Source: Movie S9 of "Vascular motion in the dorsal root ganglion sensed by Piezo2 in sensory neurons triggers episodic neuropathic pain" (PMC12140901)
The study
The authors expose the lumbar DRG, which holds the cell bodies of sensory neurons, in living, anaesthetised mice and film calcium signals. They compare uninjured mice with mice after spared nerve injury, a model of neuropathic pain, and study how local blood vessels relate to neuronal activity.

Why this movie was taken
It shows a mouse with an intact nerve, as a control for the same test in nerve-injured mice. Sensory neurons express the calcium sensor GCaMP6s (green, brighter when calcium rises with firing); blood vessels appear dark. A blunt glass pipette (about 25 µm wide for in vivo work) on a micromanipulator is pressed gently on DRG blood vessels or on the cellular area; pokes average about 170 µm of displacement, delivered over 5 s. Single view, widefield fluorescence, 4x objective, typically 1.25 to 1.67 images per second. No clock, scale bar or labels are visible in the first and last frames; the times of the pokes are not given.

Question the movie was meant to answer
How, if at all, does calcium in the DRG neurons change when a blood vessel or the cellular area is poked in an uninjured mouse?

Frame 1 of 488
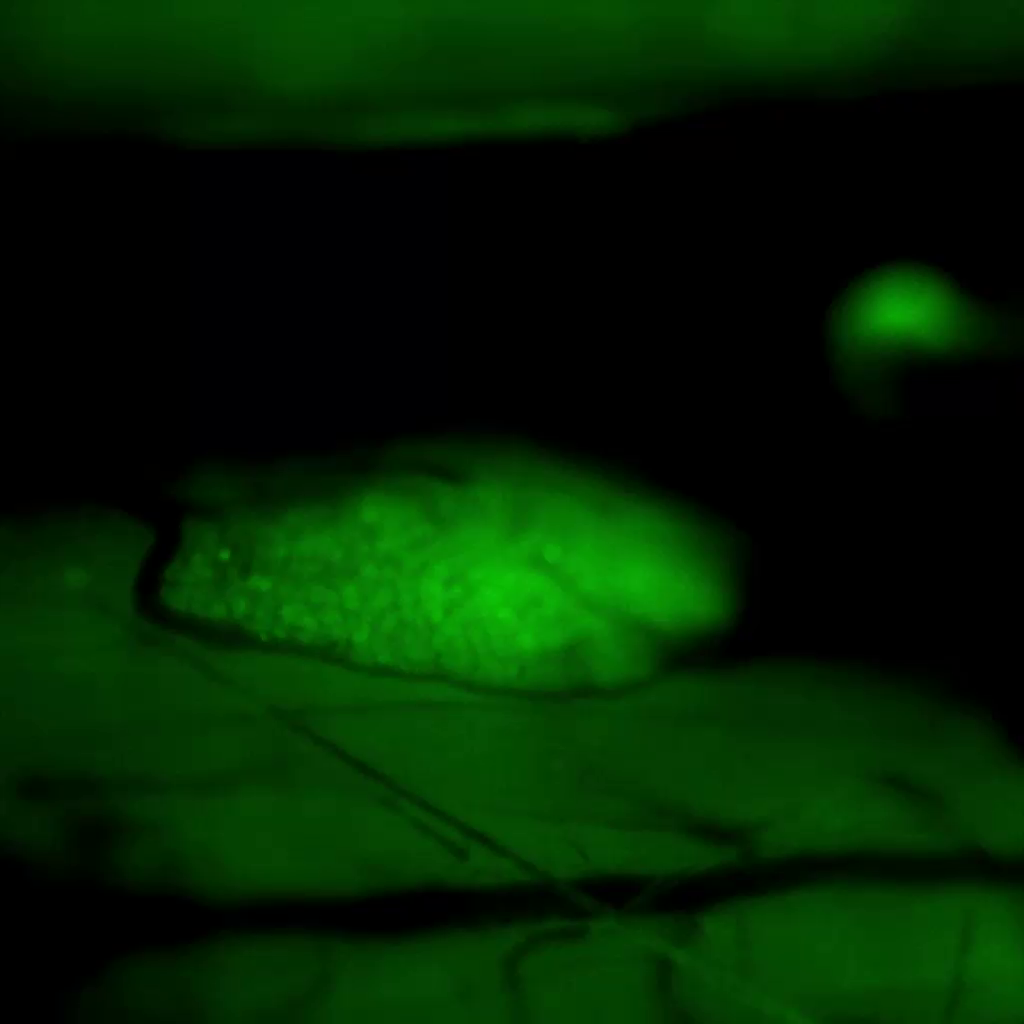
The exposed lumbar DRG is a packed cluster of sensory neuron cell bodies, here seen as a lens-shaped mosaic of small rounded profiles next to a broad, dimmer tract that is probably spinal cord or nerve root. Each neuron is pseudounipolar: one branch runs to skin, muscle or viscera and the other to the spinal cord, and spikes from the periphery can also invade the soma. There they open voltage-gated calcium channels, and GCaMP6s brightens. Each soma is wrapped by satellite glia, and a rich blood supply feeds the cell-body region. A large vessel, dark because blood lacks the sensor and absorbs light, curves around one end and along the ganglion's edge, while a finer one crosses the opposite end.

The pokes ask whether deforming a vessel, or the cells directly, makes somata fire. Force could open mechanosensitive channels such as Piezo2, or act through signals from the vessel wall.

For now the ganglion looks quiet. Most somata show similar, low baseline fluorescence, and only a few small ones stand out, which could reflect spontaneous activity or simply higher sensor expression; one frame cannot separate these. The smooth glow at the far end is mostly out-of-focus tissue, so it should not be read as high calcium.

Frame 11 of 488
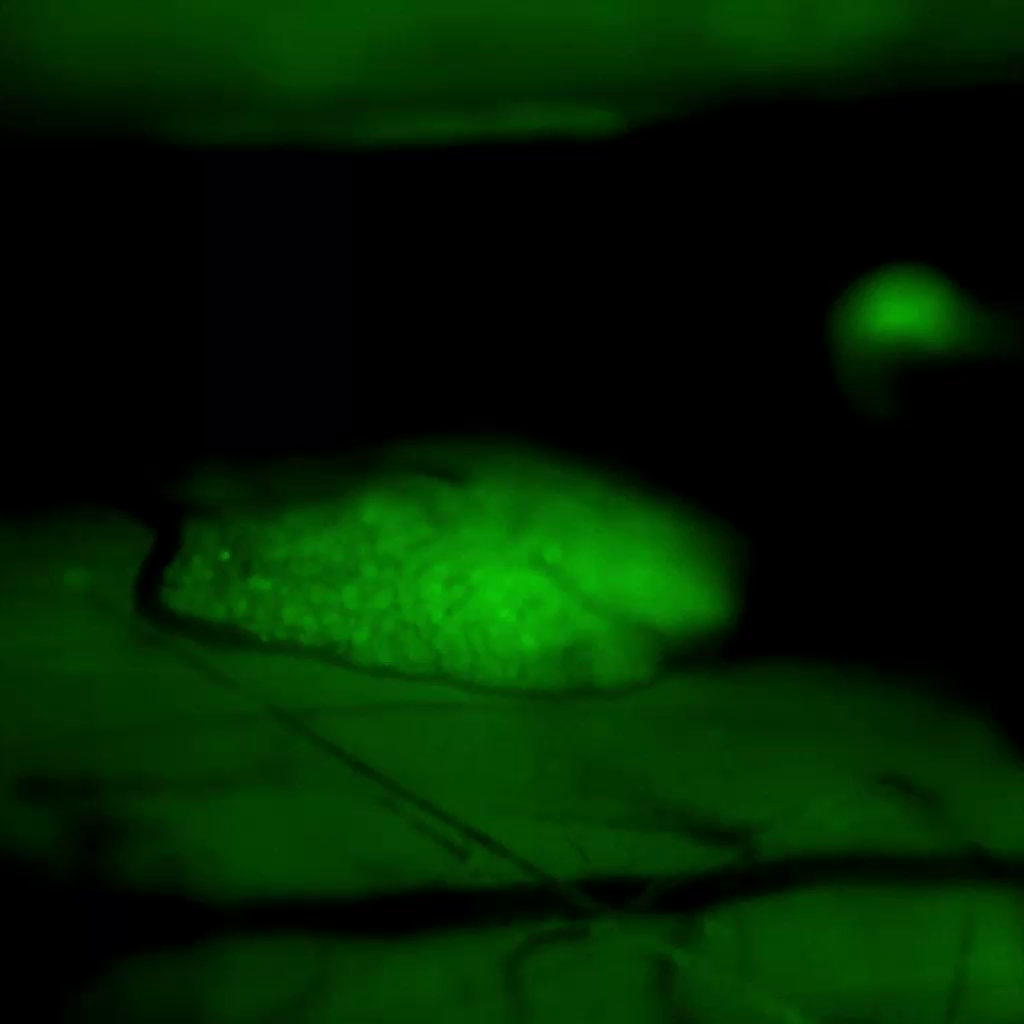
The ganglion looks at rest: no soma brightens above its neighbours, and the vessels along its edge keep their course and width, so nothing suggests that a poke has begun. This is weak evidence for silence, however. These first images are almost copies of one another, with less change between them than camera noise should give, so the opening of the file is probably held still or heavily compressed, and faint or brief transients could have been lost.

The few small somata that stood out at the start, near the end bordered by the large vessel and one rounded cell beside the finer vessel, remain equally bright. Higher sensor expression or steadily raised calcium would look like this, but with so little independent sampling a brief burst cannot be excluded. Quiet would fit an intact nerve, where most sensory neurons fire little without a stimulus.

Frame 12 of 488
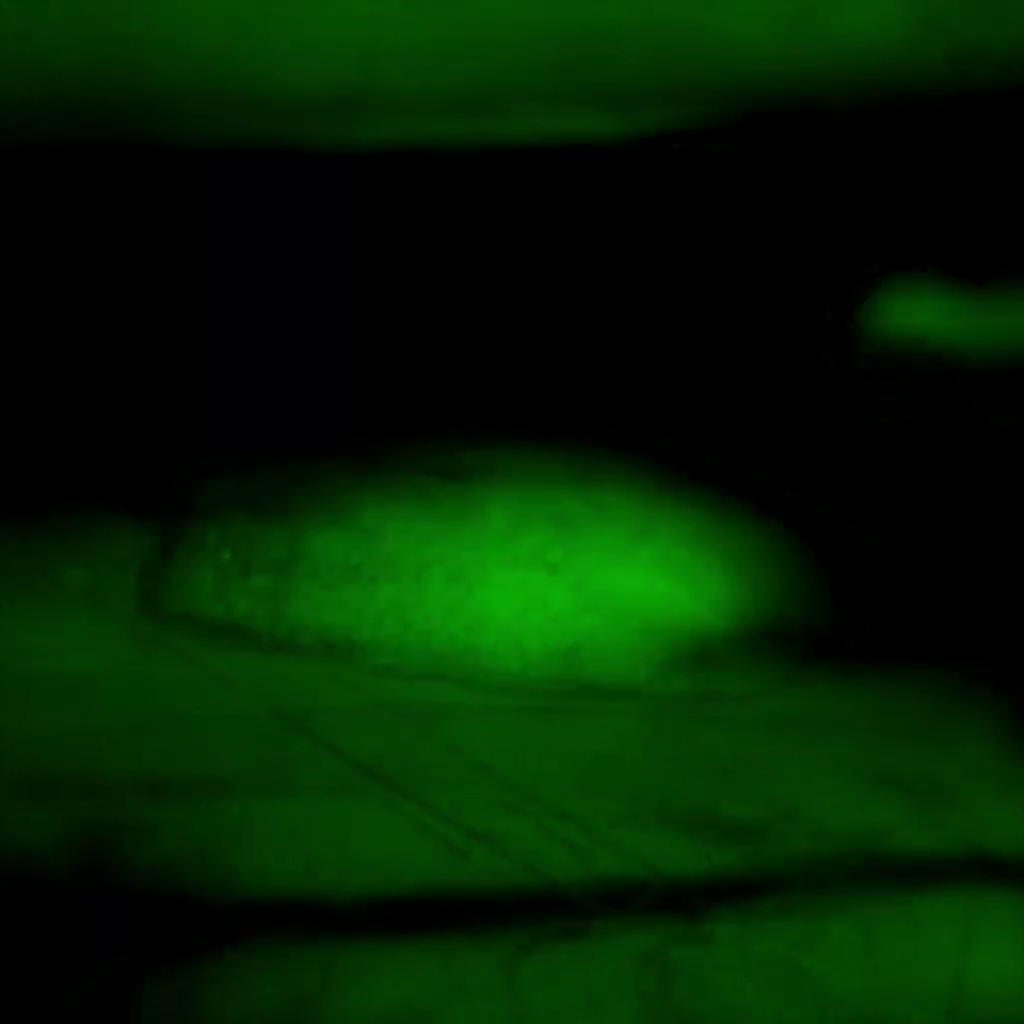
The ganglion and the tissue around it move together within one image interval, most likely because the stage or the mouse's body is shifting. The far end of the ganglion extends outward, the somata blur together, and the vessels over the neighbouring tract soften and appear doubled, as if they moved during the exposure. The separate bright structure beyond the ganglion also changes shape, so the disturbance is not confined to the neurons. A breath is less likely, because breathing should recur every image or two and nothing moved in the images before.

The smoother, broader glow should not be read as a calcium rise: out-of-focus light spreads beyond each soma, and no individual cell clearly brightens. The small bright soma near the large vessel still shows in its old place. A poke is unlikely, since neither a pipette nor a local dent is visible. Any neuronal response must be judged once the tissue settles back into focus.

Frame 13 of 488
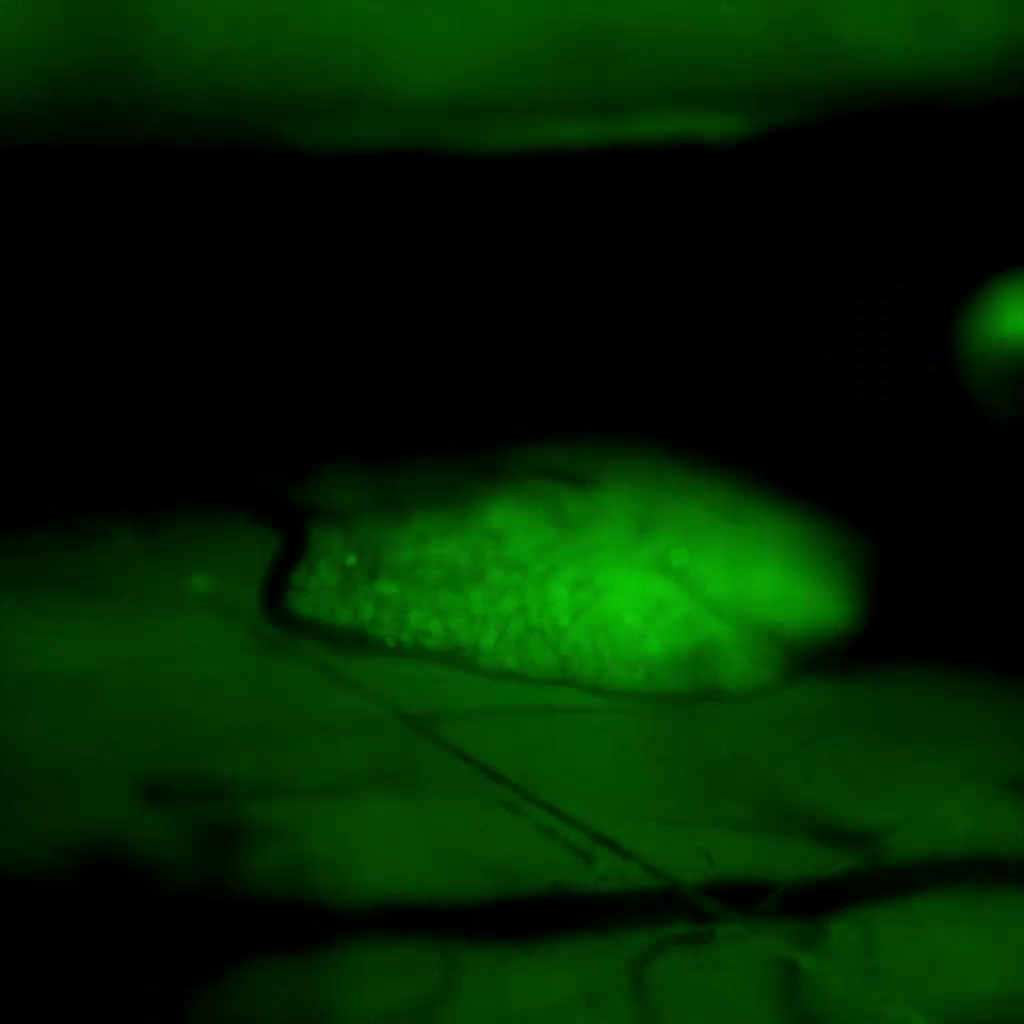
The ganglion returns to sharp focus but sits in a new place: the neurons, the large vessel, the neighbouring tract and the tissue beyond all shift the same way along the ganglion's long axis, by roughly a fifth of its length. Such a nearly rigid shift does not look like a local poke; the stage or the mouse's body has moved.

Individual somata are resolved again toward the large vessel, and the finer vessel crossing the far end reappears. The small bright soma keeps its place beside the large vessel, consistent with high expression or steadily raised calcium. The rounded soma near the finer vessel also returns in its old place with much the same prominence it had before the shift, so it has not begun to fire with the movement. Both cells can now serve as landmarks for judging later changes.

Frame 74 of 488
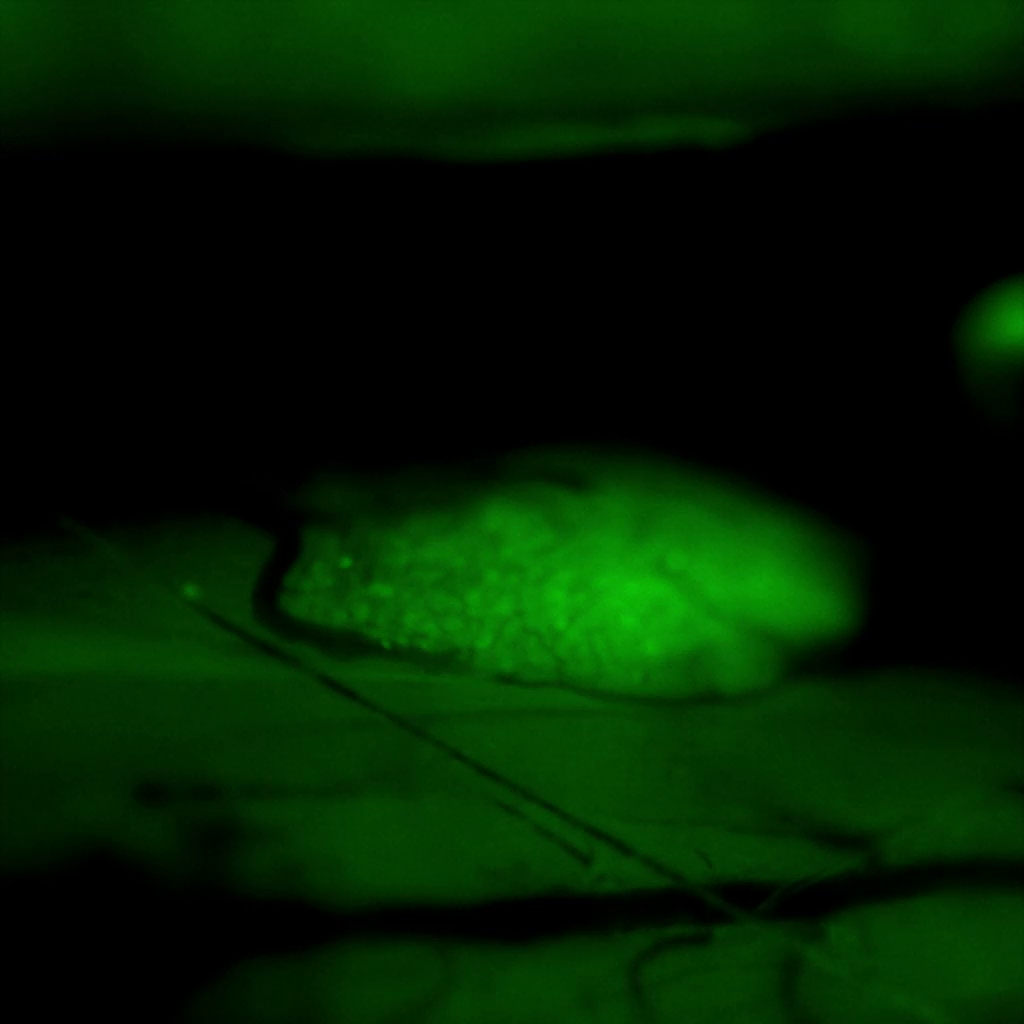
The pipette arrives and is probably pressed on the ganglion's lower border for the first time, and the neurons answer with no clustered rise; only two single somata flicker. A pale tapering shaft comes into view beside the border. The dark vessel lining that border is then interrupted just ahead of the tip for about 30 images (roughly 19 to 25 s if each frame is one image), while the ganglion shifts slightly toward the large vessel. The vessel is continuous again afterwards and the tissue moves back, which fits compression and refilling better than a shaft merely covering it.

While focus is steady and deep, one small soma at the far end, where fine vessels converge, brightens by about a quarter within some 3 s and fades over about 6 s. Another beyond the finer vessel does so more weakly a few seconds later. Their neighbours stay flat, so these look like real calcium transients. They begin several seconds into the press, over a third of the ganglion's length from the tip, so spontaneous firing is at least as likely as a response. Somata nearest the pipette are out of focus and could hide a weak rise.

The soma beside the finer vessel stays bright throughout. A loose fibre over the tract sharpens whenever focus rises, which helps separate refocusing from calcium.

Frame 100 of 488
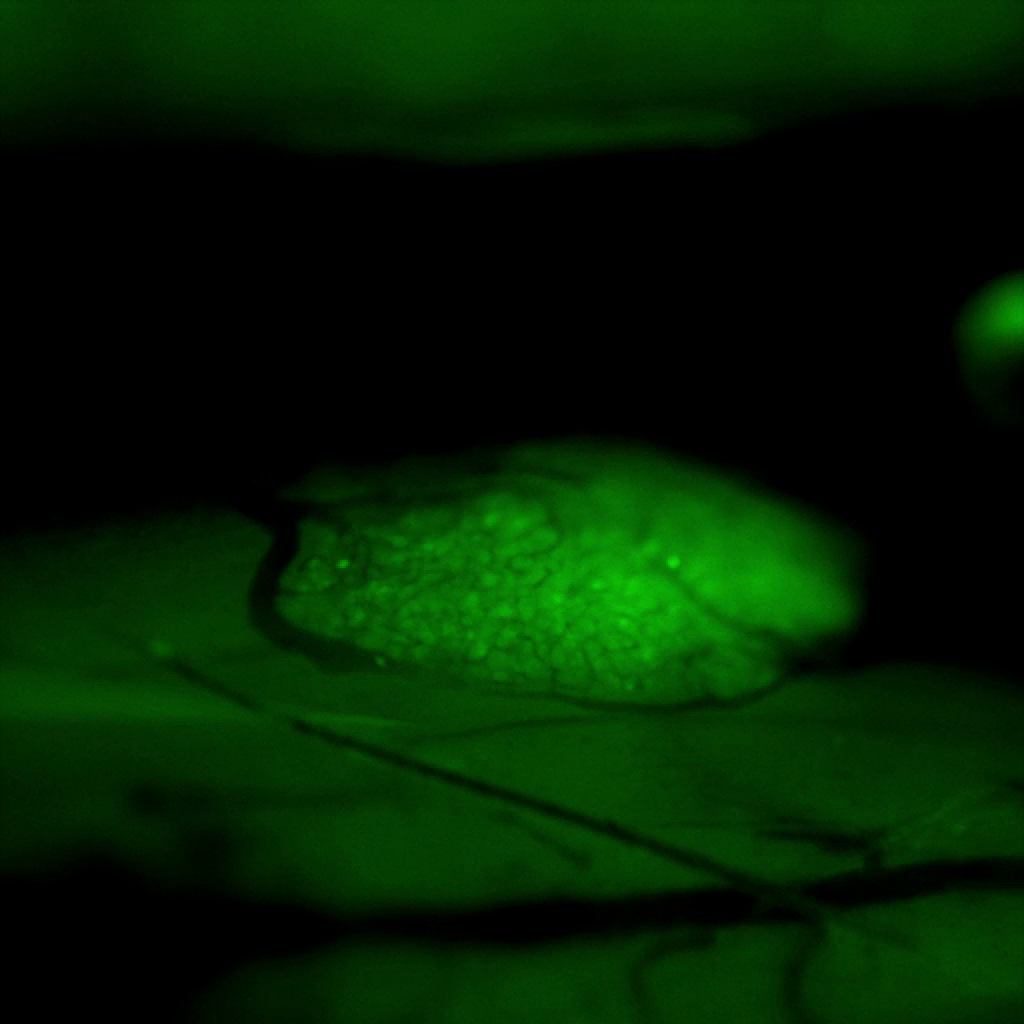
The pipette moves off the ganglion's border onto the neighbouring tract and probably presses there, dragging the ganglion with it, while the neurons show no calcium response. About halfway through the interval the shaft slides outward and the loose fibre above the tract pivots with it, as if pushed. Over the same few images the ganglion's lower border and the somata above it move toward the tract by between one and two per cent of the ganglion's length and stay there. Force on the tract is therefore carried into the ganglion through their shared sheath or roots.

For most of these 16 to 21 s (if each frame is one image) the ganglion is blurred, then its somata and the fine vessels between them sharpen together within a few seconds. Many small somata seem to brighten, but they do so as the vessels around them gain contrast, so recovered focus explains this better than synchronous firing. In the last few resolved images no soma rises above its neighbours. The soma beside the finer vessel is bright in the same place, and the large vessel's lumen stays dark and continuous.

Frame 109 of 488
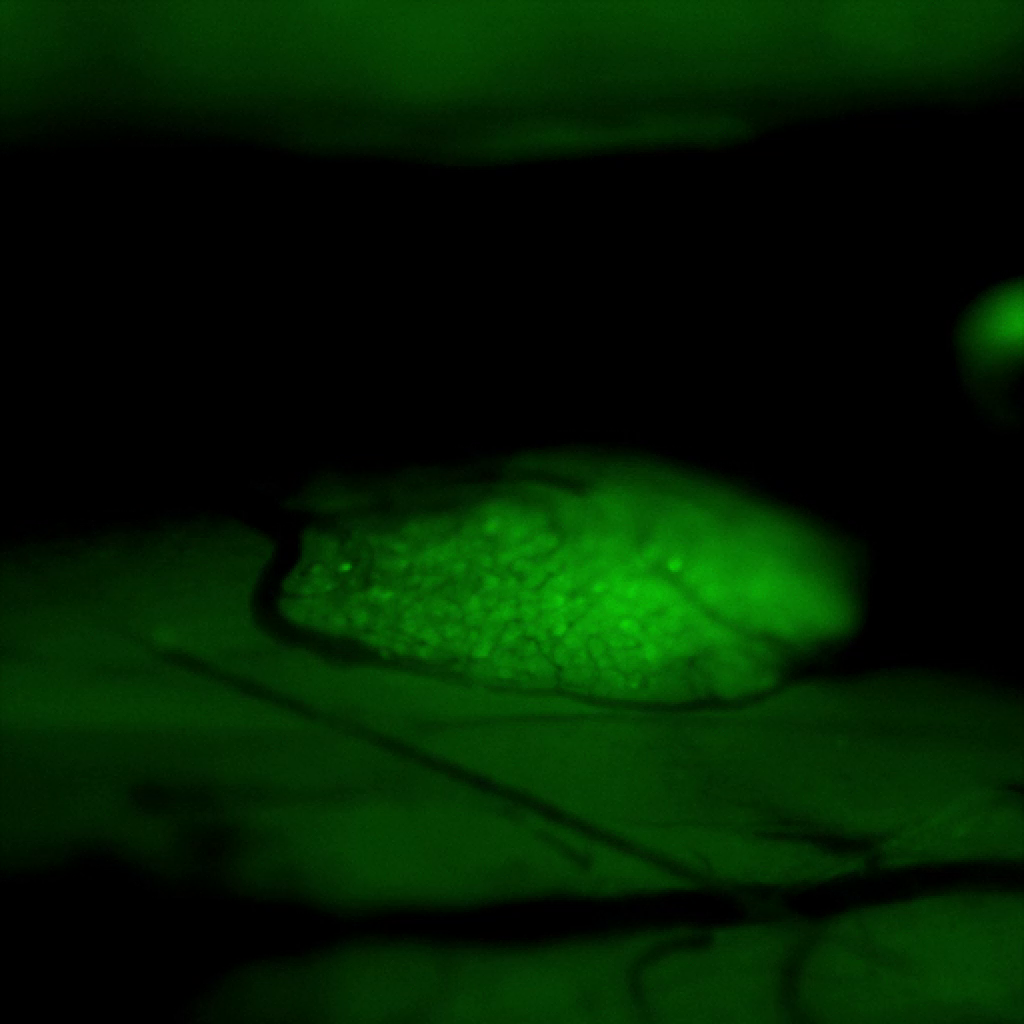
The press on the tract is released and the ganglion recoils, and the neurons stay at baseline through both. For the first half of the interval the ganglion is held displaced toward the tract and the somata keep steady. The shaft then fades from the tract, and within about four images (2 to 3 s if each frame is one image) the lower border moves back toward the ganglion while the outer edge moves inward. The ganglion narrows because pressure had flattened and widened it, so this is elastic recoil and not a change made by the cells.

No soma brightens with the stretch or the recoil. Focus is steady enough during the hold to have shown a rise in the resolved cells, though one that started at release would have little time to develop here. The soma beside the finer vessel stays bright throughout. The small soma near the large vessel looks a little crisper, and a bright spot at the nearby border fades, both more likely from altered focus than from calcium.

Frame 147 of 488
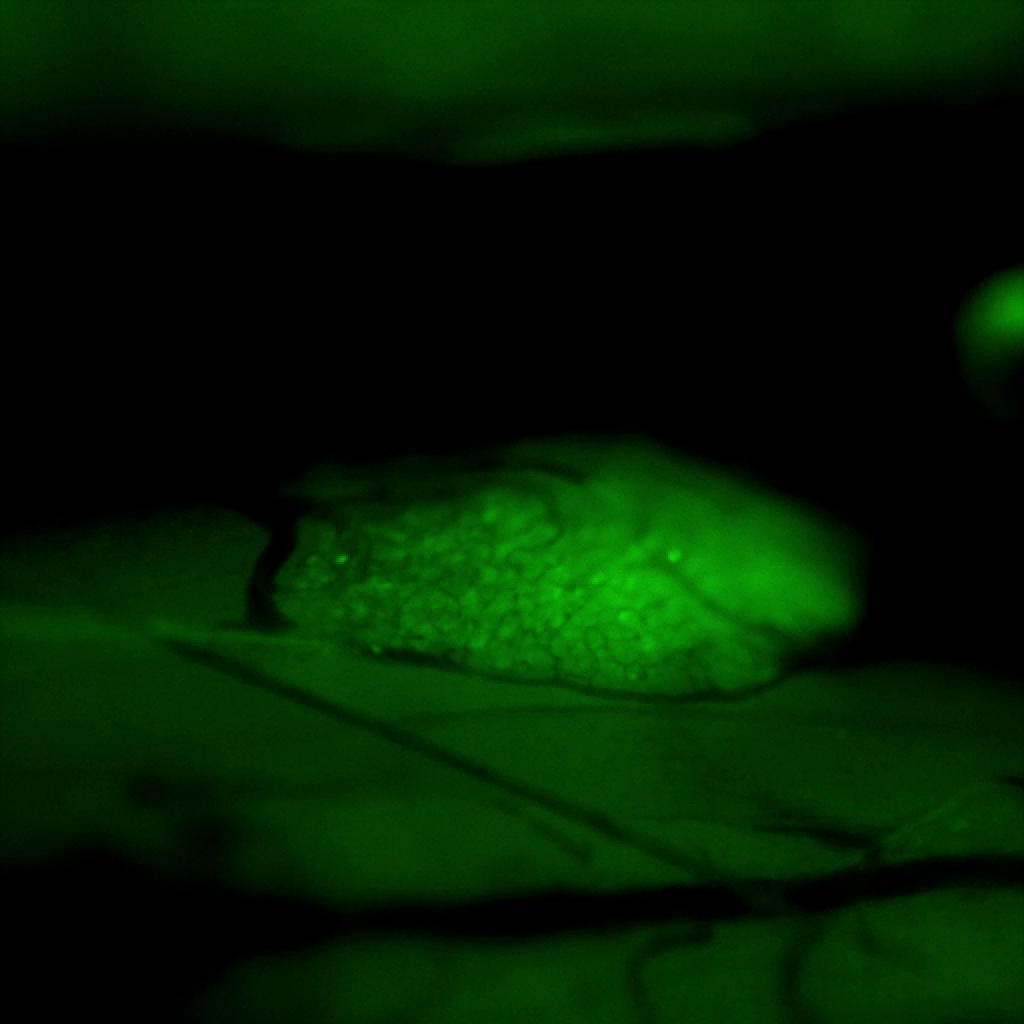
The large vessel is now probably poked where it bends around the ganglion's end: its dark lumen parts there within about three images, although it was continuous a few seconds earlier. The narrow shaft of the pipette reaches this gap from outside the ganglion, and the somata shift slightly toward the large vessel as the gap opens. That movement favours real compression, in which blood is squeezed from the lumen and force loads the vessel wall and nearby neurons, though the shaft also covers part of the vessel.

No soma clearly responds yet. Somata beside the gap keep much the brightness they had just before contact, and the soma near the finer vessel stays bright. A few specks at the gap's edge look brighter, probably because the emptied lumen no longer absorbs light above them. The earlier blurring and recovery of the cells mark a focus change, probably made to position the pipette above the tissue. This is too early to call the neurons unresponsive, because the press is still under way.

